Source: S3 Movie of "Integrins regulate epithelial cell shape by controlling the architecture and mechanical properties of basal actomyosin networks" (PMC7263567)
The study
The authors use the follicular epithelium, the single layer of follicle cells around the Drosophila egg chamber, to ask what integrins (cell-matrix adhesion receptors) do for actin and myosin networks on the basal side of the cells, which faces the basement membrane. They make mosaic tissue in which clones of cells lack the βPS integrin subunit (mys null) beside control cells.

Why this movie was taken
To follow basal F-actin live in mutant and control cells of the same cultured stage 10 (S10) egg chamber, focused on the basal stress fibers. Top panel: merge. Red is LifeactinYFP (F-actin), expressed ubiquitously. Green is Resille-GFP (cell membranes) plus the GFP clone marker: GFP-positive cells are controls, cells lacking the GFP marker are mys mutant, though Resille-GFP can still outline them. Bottom panel: LifeactinYFP alone, in grey. The methods give z-stacks every 30 s for up to 1 h; no clock or scale bar is visible in the two frames supplied.

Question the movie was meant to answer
How does basal F-actin behave over time in integrin mutant cells and in control cells?

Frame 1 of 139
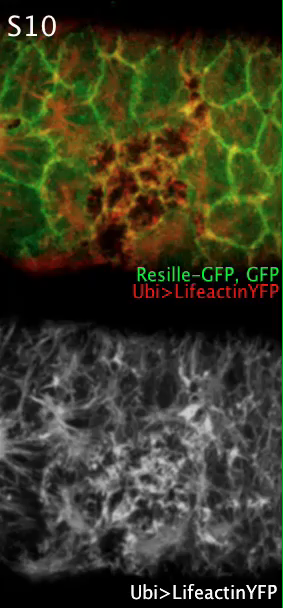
The follicle cells form a single epithelial layer around the germline, with their basal side pressed against the basement membrane. There, from other work, integrins containing βPS link the matrix through talin to the ends of actin stress fibers. These fibers normally lie parallel, across the egg chamber's long axis, and at stages 9 to 10 myosin II contracts them in pulses, helping the chamber elongate. The mosaic asks what happens to this network when a cell loses its matrix anchor, with control neighbours in the same tissue as reference.

At the start, the mys cells, recognised by their dark, GFP-free interiors, sit as a central cluster with a narrow extension between controls. Their Resille-GFP outlines enclose much smaller basal areas than those of controls, suggesting that poorly anchored cells have contracted or been squeezed basally, although a tilted focal plane could contribute. Their F-actin forms a dense, irregular mesh of clumps and ring-like gaps rather than aligned bundles. Control cells spread wider and hold longer filaments, some fanning out from bright foci, so their array is not uniformly parallel here either. Whether the mutant mesh is static, pulsing or flowing cannot be judged from one frame.

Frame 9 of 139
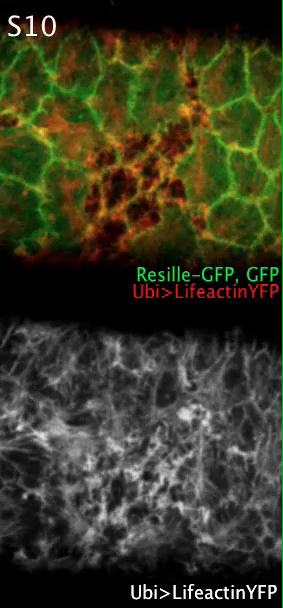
Basal F-actin in the mys cells is mobile rather than frozen. Over about 4 minutes, if each frame is one 30 s stack, clumps and short struts merge, split and shift within the small cells, and the dense mesh opens into a coarser one. Actin now lies more along the Resille-GFP outlines, around darker interiors. Myosin II is probably pulling on filaments that lack a firm βPS anchor, so the network collapses and reforms locally, with actin turnover adding to the change.

The clone keeps its shape and small basal areas, so this remodelling happens inside the cells without visible rearrangement of neighbours. Bright actin in the clone's narrow extension rounds up into a compact cluster.

Control cells also change: their fans shift and the diffuse actin sheet below the clone fades, perhaps as fibers pass through a weaker phase. Because cell outlines sharpen while fibers dim elsewhere too, a slightly more apical focus may explain part of the opening, and rhythmic pulsing is not yet established.

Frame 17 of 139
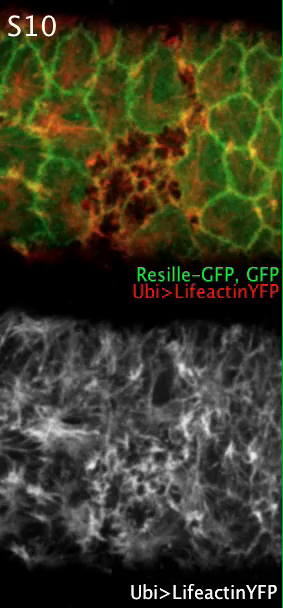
Control and mys cells now diverge in how their basal actin condenses. In the control cell bordering the clone on its upper left, a diffuse F-actin sheet gives way to bright, roughly parallel fibers converging on one focus. A short streak appears first, then the bundle brightens and lengthens over about the last two minutes, if each frame is one stack, while the sheet beside it clears. Myosin II probably gathers filaments there into a bundle that integrin anchors can hold under tension. One such build-up does not establish a pulse cycle.

The mys cells assemble no comparable array. Their struts and small rings keep reconnecting within persistently small basal areas. A compact actin focus forms abruptly at the clone border, lasts a few frames, then shrinks, and the earlier cluster in the narrow extension also breaks up, so these condensations are transient. Unanchored contraction followed by disassembly would fit. Fibers sharpen in other controls too, so a more basal focus may add to the contrast.

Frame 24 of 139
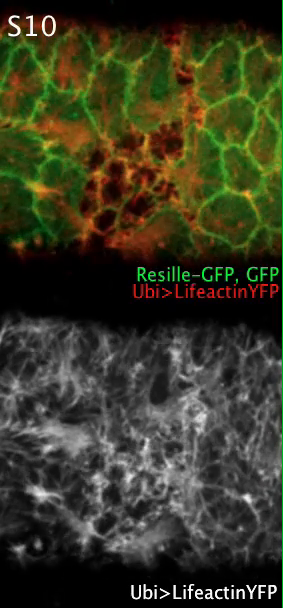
Control cells build and release their basal actin arrays out of step with one another. Beside the clone's upper left, the bundle described earlier loses its distinct fibers and spreads back into a diffuse sheet within about 2 minutes, if each frame is one stack. The control cell below the clone meanwhile regains its faded sheet, now with faint oblique fibers, and the one on the clone's right gains F-actin. Opposite changes in neighbours argue against focus drift as the sole cause. Contraction followed by relaxation, with local myosin II activity rising and falling, would fit, though no cell has yet shown repeated, regular cycles.

The mys cells keep remodelling without forming a broad fiber array. Along the clone's lower left, several dark actin-poor interiors open, bounded by actin near the Resille-GFP outlines, while clumps elsewhere keep reconnecting. In the narrow extension, bright struts reorganise into a compact cluster of tiny rings. Without βPS anchorage, contraction probably gathers filaments locally and toward cell edges, while basal areas stay small.

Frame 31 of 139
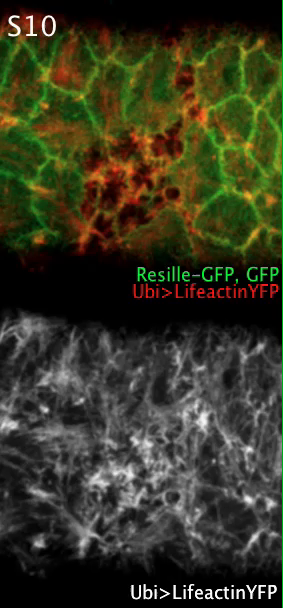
The mys cells' F-actin shifts from an open mesh back toward dense clumps within about 3.5 minutes, if each frame is one stack. The actin-poor interior at the clone's lower left shrinks and is crossed by struts, then a bright star-shaped focus forms at its edge, while actin in the clone's centre gathers into broad, irregular patches, most strongly in the last two frames. Opening and refilling are therefore reversible, as expected if myosin II keeps gathering filaments that lack βPS anchorage while turnover replaces them. At the right margin a small round gap opens and persists, edged by F-actin. It excludes the GFP marker too, so it is probably a rounded lobe of a mutant cell, although a vacuole would look alike. The mutant profile in the narrow extension roughly doubles in area, so this cell gains basal surface at this focal plane rather than being pinched.

Control cells keep cycling through different states: the sheet at the upper left weakens to faint, roughly parallel fibers, while the cell below the clone sharpens its fan and then dims. Fibers also sharpen elsewhere in the last frame, so a more basal focus probably exaggerates the final clumping.

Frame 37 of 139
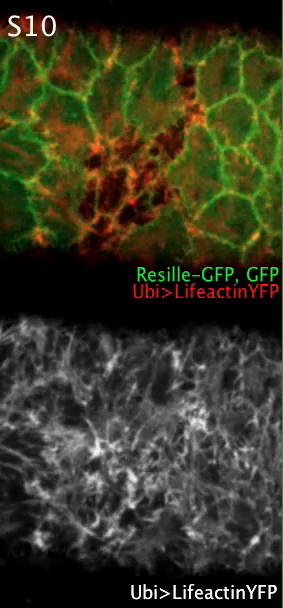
The mys cells reopen their actin mesh soon after clumping it, so the condensed state lasts only minutes. Over about 3 minutes, if each frame is one stack, the broad central patches split into narrower clumps and struts. Two actin-poor interiors widen between them, and the star-shaped focus at the clone's lower left weakens. Without βPS anchorage, myosin II contraction probably tears the network as well as gathering it, while basal areas stay small.

The round, GFP-free profile at the right margin keeps its F-actin rim until it shrinks in the last two frames, having lasted about 4 to 5 minutes in all. Because actin rim and GFP-free interior close together, a retracting lobe of a mutant cell fits better than a free actin ring or a vesicle coat, though the movie does not settle it.

At the clone's upper-left border, a small F-actin spot grows steadily into a bright focus, with a filament reaching into control territory. The adjoining control sheet gains nearly half its F-actin signal by the end, a new build-up about 8 minutes after the same area's peak near frame 21. Sharper Resille-GFP outlines in the clone at the end suggest that a slightly more apical focus exaggerates the opening.

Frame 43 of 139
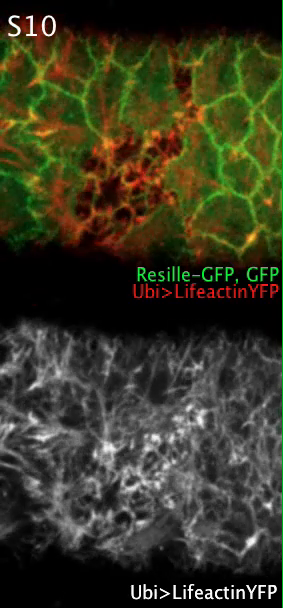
The mys cells rebuild their basal actin as rings rather than fibers. Over about 3 minutes, if each frame is one stack, the thick central strut breaks into a fine mesh. Its filaments then gather into bright-edged loops around dark interiors, most clearly in the last three frames. Some loops follow Resille-GFP outlines and are probably cortical actin, while smaller ones seem to lie inside cells; inside the clone the membrane signal changes together with actin, so outlines alone cannot separate the two. A tiny ring persists where the rounded profile at the right margin has shrunk, probably what remains of that lobe. Without βPS anchorage, myosin II probably pulls filaments toward cell edges and into local loops, while basal areas stay small.

The focus at the clone's upper-left border broadens and dims slightly, as fibers extend from it into the control cell above. The adjoining control sheet peaks at the start of the interval and then loses about a quarter of its F-actin, so its build-up gives way to relaxation. Farther left, control actin sharpens into near-parallel streaks, so controls still condense actin into bundles at different places and times.

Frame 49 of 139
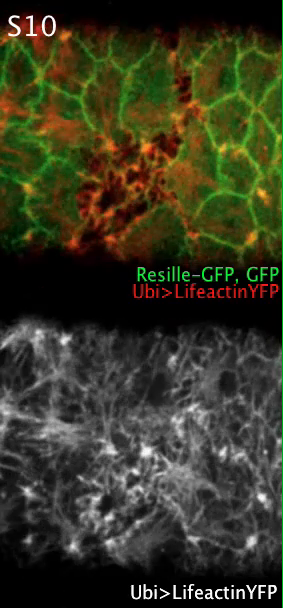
The mys cells dismantle their actin rings and gather the filaments into clumps again, so the loops were another passing state. Over about 3 minutes, if each frame is one stack, the large wedge-shaped interior at the clone's centre narrows to a small round gap, while the dark loop below it fills and breaks into short, irregular struts. A new focus appears at the clone's upper edge and brightens quickly over the last three frames, beside the older, shrinking one. Myosin II probably still draws these filaments together, but without βPS anchorage they collapse locally instead of aligning.

Two control neighbours build broader arrays meanwhile. At the upper left, the near-parallel streaks widen into a dense band of fibers, and the cell on the clone's right steadily gains a sheet with filaments fanning from the clone border. The actin arc left of the clone weakens, so controls remain out of step. Resille-GFP outlines blur inside the clone but stay crisp in right-hand controls, so a uniform focus shift cannot easily explain the clumping.

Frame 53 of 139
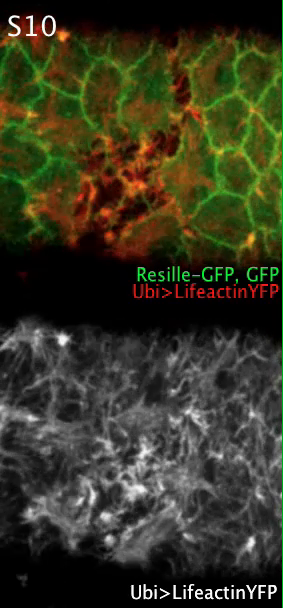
Control cells trade contractile states around the clone while the mys cells only rearrange theirs. Over about 2 minutes, if each frame is one stack, the dense fiber band at the upper left thins into faint strands. The control cell at the clone's lower left gains a broad F-actin sheet instead, and the cell below the clone strengthens its oblique, near-parallel fibers. This out-of-step loss and gain fits local rises and falls in myosin II activity, with integrin anchors probably letting filaments span the basal surface.

In the mys cells, a loop near the clone's centre opens briefly, then collapses into a bright clump. Fine mesh on the clone's left coalesces into a thick, curved strut beside a widening actin-poor interior. The recent focus at the upper edge loosens into branches, whereas two compact foci lower in the clone persist. Bundling therefore does occur without βPS, but these bundles stay short and do not align into an array, probably because their ends lack firm matrix anchorage.

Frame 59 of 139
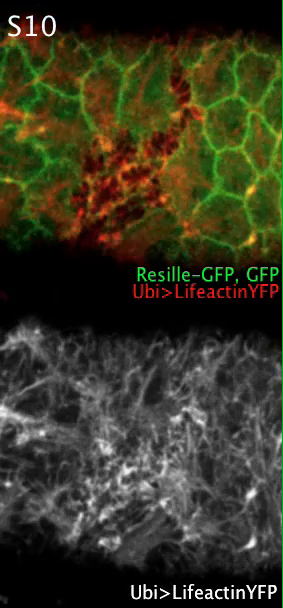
The mys cells break their thick actin bundles back into a fine mesh, so the bundles last only a minute or two, if each frame is one stack. The curved strut on the clone's left shortens and is gone by mid-interval, and the actin-poor interior low in the clone fills with small struts. One of the two compact foci low in the clone disperses; the other broadens. Near the centre, a small F-actin ring thickens and widens, then loses its even outline. Without βPS anchorage, myosin II probably still gathers filaments, but the resulting bundles and rings come apart rather than holding tension.

The mutant profile in the narrow extension is now crossed by thin struts that carry both F-actin and membrane signal, dividing it into dark fingers. They look like membrane protrusions with an actin core, though whether they belong to the mutant or to its neighbours is unclear.

Control neighbours rise and fall too. The sheet at the clone's lower left draws into a star-shaped array and then fades, while the cell on the clone's right brightens slightly into a fan. This staggered timing supports cell-by-cell contractility.

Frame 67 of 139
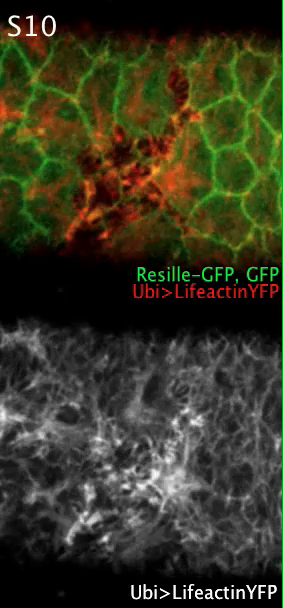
The control cell on the clone's right contracts its basal actin again, the clearest sign so far that one cell repeats the cycle. Over about 4 minutes, if each frame is one stack, its sheet first fades, then within the last two or three frames condenses into a bright star-shaped array at the clone border. This cell also brightened, much more weakly, around frames 49 and 59, so recurrent myosin II activity fits, though three rises do not prove a regular period. Controls farther right do not brighten with it, which makes the star hard to dismiss as a focus effect.

The mys cells align one bundle briefly: on the clone's left a straight strut assembles and thickens beside an actin-poor interior, then shortens and bends as another bundle lengthens below it. Near the active control cell, mutant mesh collapses into clumps at the border, perhaps pulled by that neighbour as well as by its own myosin II. In the narrow extension, struts bearing actin and membrane signal line up like the teeth of a comb across the mutant profile and keep changing shape. Protrusions reaching in from the cell edge would explain them better than torn stress fibers would.

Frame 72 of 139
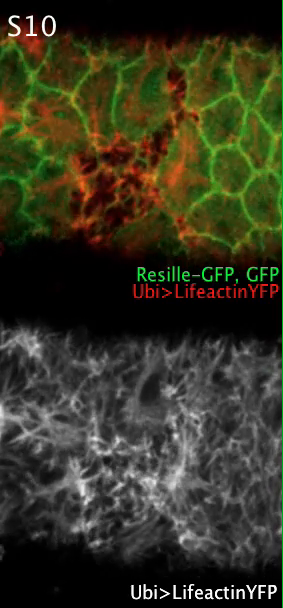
The control cell on the clone's right partly relaxes after the rise of the last interval. Its star-shaped array stays bright for about 1.5 minutes, if each frame is one stack, then loses its compact centre and resolves into slender fibers running along the clone border. Its F-actin remains well above the level before the rise, so the contractile state has eased rather than ended; local myosin II activity is probably falling while anchored filaments stay spread out. Oblique fibers in the control below the clone and streaks at the upper left become clearer meanwhile, so the dimming is not simply a loss of basal focus.

The mys cells disperse the clumps at that border into a fine mesh of small pores as the neighbour relaxes. This timing fits my suggestion that the neighbour helped pull them, but does not prove it. The lower-left bundle fragments early, while a compact focus higher on that side brightens and then branches. Without βPS anchorage, mutant actin again changes form without building a lasting array, and basal areas stay small.

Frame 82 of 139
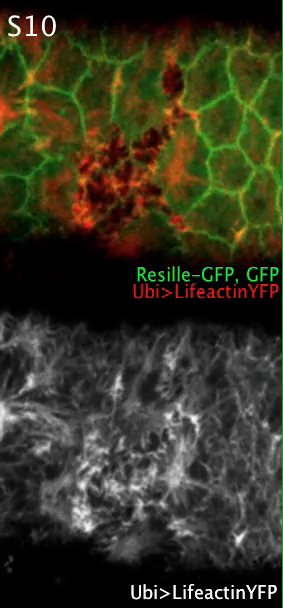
The control cell on the clone's right contracts again almost at once. Its F-actin re-forms a bright star at the clone border within about 1.5 to 2 minutes, if each frame is one stack, then stretches into a band along the border and dims. Local myosin II activity probably rose again before the array had dispersed. Other controls stay out of step: the star-shaped array left of the clone fades to a diffuse sheet, while the upper-left fibers become denser and converge on a bright focus. Between two controls above the clone, a compact F-actin spot lengthens into a streak along their shared outline, perhaps cortical actin.

The mys cells first spread their actin into fine mesh, then gather it into a growing clump at the lower left. In the narrow extension, the mutant profile shortens and widens from an elongated shape into an oval above a thin neck. It ends with about as much area as it began with, so the cell is changing shape rather than being squeezed off the basal surface. The comb of struts inside it clears meanwhile, which would fit protrusions retracting.

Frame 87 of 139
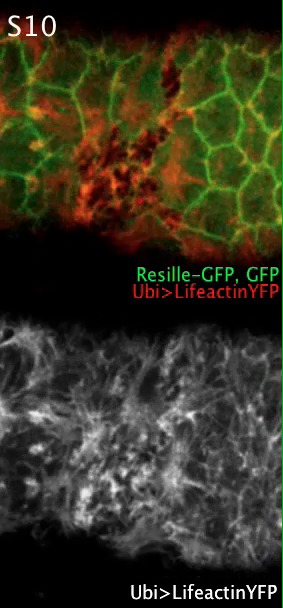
A control cell at the clone's upper-left border builds a new basal actin array. Over about 2.5 minutes, if each frame is one stack, a diffuse F-actin patch thickens there, then resolves into a fan with fine filaments reaching away from the clone. Local myosin II activity probably gathers filaments that integrins anchor, although the patch abuts mutant cells that may contribute. The control left of the clone loses its sheet meanwhile, keeping thin strands. The one on the right keeps its star-shaped array but dims, while the controls on either side of the clone's narrow extension start to brighten, so neighbours are in different phases.

The mys cells finish condensing their lower-left clump within the first minute, then it splits around a small dark gap and dims. Central struts likewise thicken briefly and break into short clumps. Condensation without βPS anchorage again fails to produce lasting fibers.

The oval profile in the narrow extension keeps its size. Thin struts cross it again at the end, so actin-rich protrusions probably return there.

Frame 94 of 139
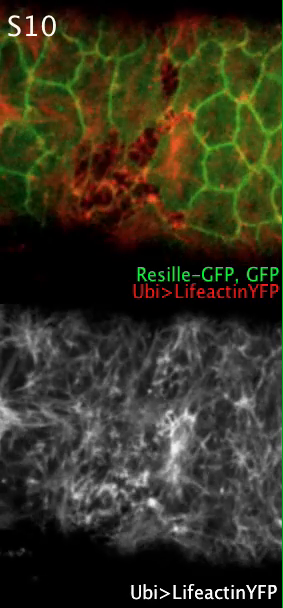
Two control cells flanking the clone's narrow extension contract together, while the mys cells run through another gather-and-disperse cycle. The cell above the clone and the one across the extension brighten into a sheet and a fan that meet at the neck, peak about 1.5 minutes into the interval, if each frame is one stack, and fade over the next 2. Neighbours can therefore pulse in phase even while others do not. The control on the clone's right draws its star-shaped array into a long band along the border, brightest at the end, suggesting sustained or renewed myosin II activity, and the upper-left fan disperses within about 2 minutes.

In the mys cells, the lower-left clump thickens again into a bright arch, while a shorter curved bundle forms low in the clone. Both break into separate foci and then a fine mesh. A thin, straight strand appears near the clone's lower-right tip, then fades as its inner end becomes a compact focus. Mutant actin can straighten briefly, but without βPS anchorage tension probably pulls such strands in. The curved epithelium is meanwhile slipping out of the focal plane along the clone's lower edge, so some loss of actin there may be geometric.

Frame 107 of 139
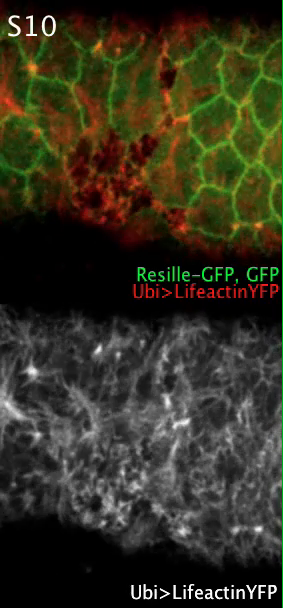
The control cell on the clone's right winds down from its long contractile phase. Over about 6.5 minutes, if each frame is one stack, its F-actin band first shortens into a star-shaped focus at its lower end, then fades to a slender strand along the clone border, as expected if local myosin II activity falls. The two controls flanking the narrow extension rise together as this cell declines: a sheet above the clone and a fan across the neck peak midway, about 5.5 to 6 minutes after their last shared peak, then thin. That interval is close to the 6.6-minute period of basal myosin in wild-type follicle cells [PMC4759631]. A thick curved bundle condenses farther left in the last minute or so.

The mys cells gather struts into a broad lower-left clump by mid-interval, which then opens around dark gaps and breaks into fine mesh. A straight strand near the lower right again fails to last, consistent with weak βPS anchorage. The mutant profile in the extension loses about a third of its area in the second half. Spreading by the controls beside it could do this, but so could a change of focus.

Short, bright actin bars appear at the clone's neck and on control outlines at the end. They may be cortical actin; a slightly more apical focus could reveal them and exaggerate the band's final fading.

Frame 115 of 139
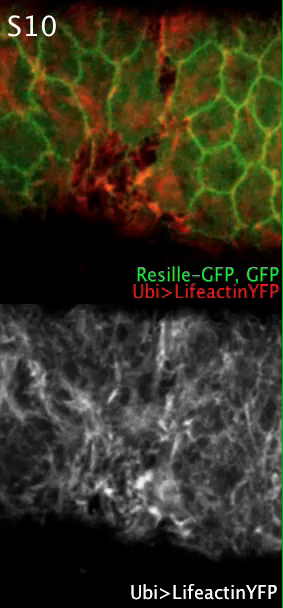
The control cell on the clone's right re-enters a contractile phase. Over about 4 minutes, if each frame is one stack, a diffuse F-actin sheet spreads through its lower part while its border strand persists. A small focus where this cell meets the mys clone grows steadily into a bright, elongated clump. Myosin II probably gathers actin there, but the focus sits on the border, so either cell could own it.

The controls flanking the narrow extension brighten again, first the one across the neck and about a minute later the patch above the clone, roughly 5 to 6 minutes after their previous peaks. Recurrence at similar intervals in two neighbours suggests a real, if loose, rhythm. Farther away, the upper-left bundle fades and then re-forms as a broader fan, so phase still differs between cells.

Away from the border, the mys cells reshape their mesh into small loops around a dark interior by mid-interval, then into short struts and clumps. A few struts lie nearly parallel at the end, but no broad array forms, consistent with weak βPS anchorage. The actin bars at the clone's neck brighten and fragment within about 2.5 minutes, so they are dynamic too, although a more basal focus may contribute to their loss.

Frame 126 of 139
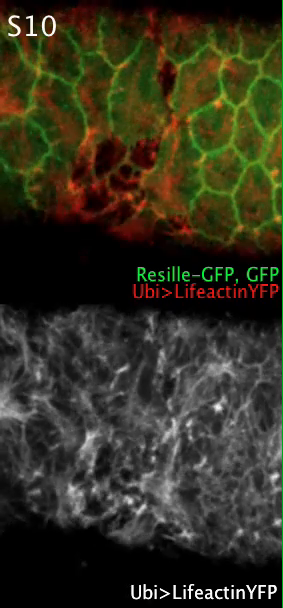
The control cell on the clone's right peaks and relaxes while contraction moves to the controls flanking the clone's neck. In the first 2 minutes, if each frame is one stack, its lower sheet condenses into a bright focus, then loosens into slender fibers, with only partial refilling at the end. As it fades, a sheet above the clone resolves into near-parallel fibers, and about 1.5 minutes later a fan forms across the neck. Both converge on a bright actin arc there, then fade over about 2 minutes. Myosin II in both cells probably pulls toward this shared border. The mutant profile in the neck does not shrink while they contract: it is slightly larger at their peak and smaller afterwards, so this pulse gives no sign of squeezing it.

In the mys cells, the border clump shrinks, briefly lengthens and disperses. It stays separate from the neighbour's focus, so it is more likely mutant actin. Mesh elsewhere clumps, then opens around dark interiors edged by Resille-GFP outlines. Those sharper outlines suggest a more apical focus that exaggerates the opening, although a star-shaped array brightens in controls at the far left.

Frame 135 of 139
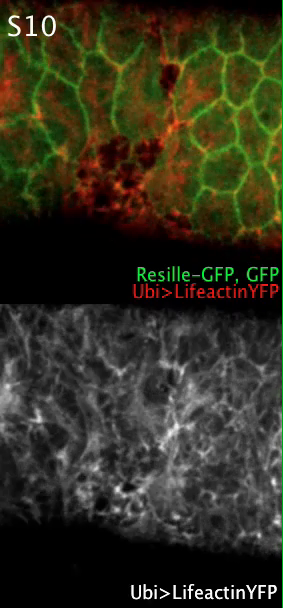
The control cell above the clone contracts basally again, with its strongest build-up so far. Within about 2.5 minutes, if each frame is one stack, its diffuse F-actin thickens into a broad, finely streaked sheet beside a bright arc and focus at the neck, then disperses over the next 2 minutes. This is its fifth clear rise since about frame 89, most of them 5 to 6 minutes apart and one about 3, so recurrent myosin II activity fits well even though the rhythm is uneven. The control on the clone's right meanwhile briefly shows a weak star-shaped array and then keeps only a slender border strand, so it is out of phase with this cell.

The mys cells fill a large actin-poor interior at the clone's upper left with faint mesh, while clumps lower down break into fine struts and then close into small, bright-edged rings. Without βPS anchorage, filaments probably still gather locally but cannot span the cell as an array. The mutant profile in the neck becomes slightly rounder at the height of the control's build-up, but its area hardly changes, so the movie gives no evidence that the control squeezes and releases it.

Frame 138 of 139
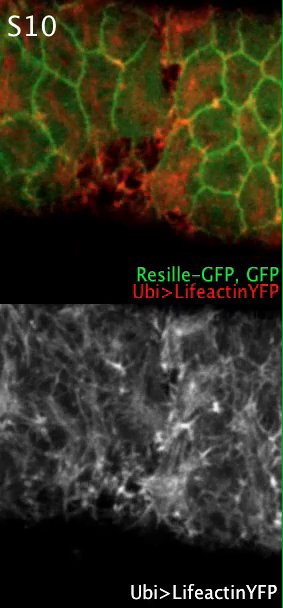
The control cell on the clone's right starts another build-up, after declining to a slender border strand. Over about 1.5 minutes, if each frame is one stack, F-actin thickens into a sheet in its lower part, while near-parallel fibers emerge between that sheet and the bright arc at the clone's neck. Renewed myosin II activity on integrin-anchored filaments fits, and this further return strengthens the case for recurrent contraction, although this cell's rises have come at uneven intervals. The control above the clone keeps fading as this one rises, while the cell across the neck stays bright, and a compact focus appears quickly where control outlines meet, perhaps cortical actin.

The mys cells open one actin-poor interior beside the active neighbour, then partly close it, while small rings break into short struts. They remain mobile and basally small, yet still build no broad array, consistent with lost βPS anchorage. The mutant profile in the neck keeps about the same width and area as the control beside it brightens, so it shows no squeezing here. Below it, the outlines of the two flanking controls now almost meet, leaving little mutant surface between the profile and the clone at this focal plane.

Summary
Follicle cells contract basal actin against the basement membrane. From other work, βPS integrins anchor stress fibers there and myosin II pulls on them in pulses. Throughout, control cells built broad sheets, fans and star-shaped arrays, then dispersed them, often out of step. Times assume 30 s per frame, although the 138 image frames (the last frame is blank) then exceed the stated hour. The control on the clone's right gained actin weakly near 24 and 29 minutes, strongly near 34, held a star or band with dips until about 50, then rose again near 57–60 and 68. The two controls flanking the clone's narrow extension pulsed more evenly: the one above the clone peaked at frames 89, 101, 113, 119 and 131, the one across the neck at 90, 101, 111 and 122, mostly 5 to 6 minutes apart and nearly in phase. Wild-type basal myosin has a 6.6-minute period [PMC4759631].

The mys cells had small basal areas from the start, about half or less those of controls. Their actin kept passing between mesh, clumps, short bundles and rings, most states lasting minutes or less, without forming a broad array. Some struts carried both actin and membrane signal and are probably protrusions. Myosin II probably still gathers the filaments: a companion movie of the same study (S4) shows myosin rising and falling in mys cells. Myosin and tension were not imaged here.

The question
Basal F-actin in mys cells is highly mobile but disorganised: it gathers and disperses locally, making short-lived struts (frames 53, 67), rings (43) and clumps (31, 94). Small areas of mutant actin fluctuate about as strongly as control areas, but no repeated interval stood out. Control cells assemble broader, longer-fibered arrays that rise and fall, best seen in frames 59–101 and 111–138. The movie answers partly. It clearly shows dynamic actin in both genotypes and different organisation, with a loose rhythm in some controls. It does not show that mutants lack a rhythm, because their cell borders are hard to trace, nor that myosin II drives the changes. In other work, β-integrin or talin knockdown lowers basal myosin, and talin knockdown reduces the amplitude and cycle time of actin oscillation [PMC5399299]. Only one clone is visible, many control arrays were fans or stars, and the clone's lower edge slips out of the focal plane, most clearly after about frame 80.

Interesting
1. Control actin repeatedly focuses at the clone border (frames 67, 90, 101, 122), and the two cells flanking the extension pulse together. Neighbours may pull harder against weakly anchored cells, or be mechanically coupled. High confidence in the pattern, low in the cause. Test: image myosin II and compare border with distant controls, then laser-cut the arrays.

2. The mutant profile in the extension enlarges about six-fold up to frame 75, then loses roughly a third by the end, and control outlines nearly close the gap below it. Its size does not fall with each control pulse, so pulsed squeezing is not supported. Slow spreading of controls over mutants remains possible: in a companion movie (S9) control cells cover most of a mys clone, while GFP-negative non-mys clones (S10) stay uncovered. Moderate confidence in the size change, low in the cause because focus shifts. Test: reconstruct cell volumes in 3D.

3. The mutant profile in the extension shows comb-like struts with actin and membrane signal (frames 55–70), resembling the cortex-borne actin protrusions of mys cells in another companion movie (S5). One actin ring (frames 28–35) surrounded a rounded, GFP-free profile, probably a mutant lobe; smaller rings (43, 135) remain unidentified. Moderate confidence. Test: label mutant membranes alone, and inhibit Arp2/3 or ROCK.

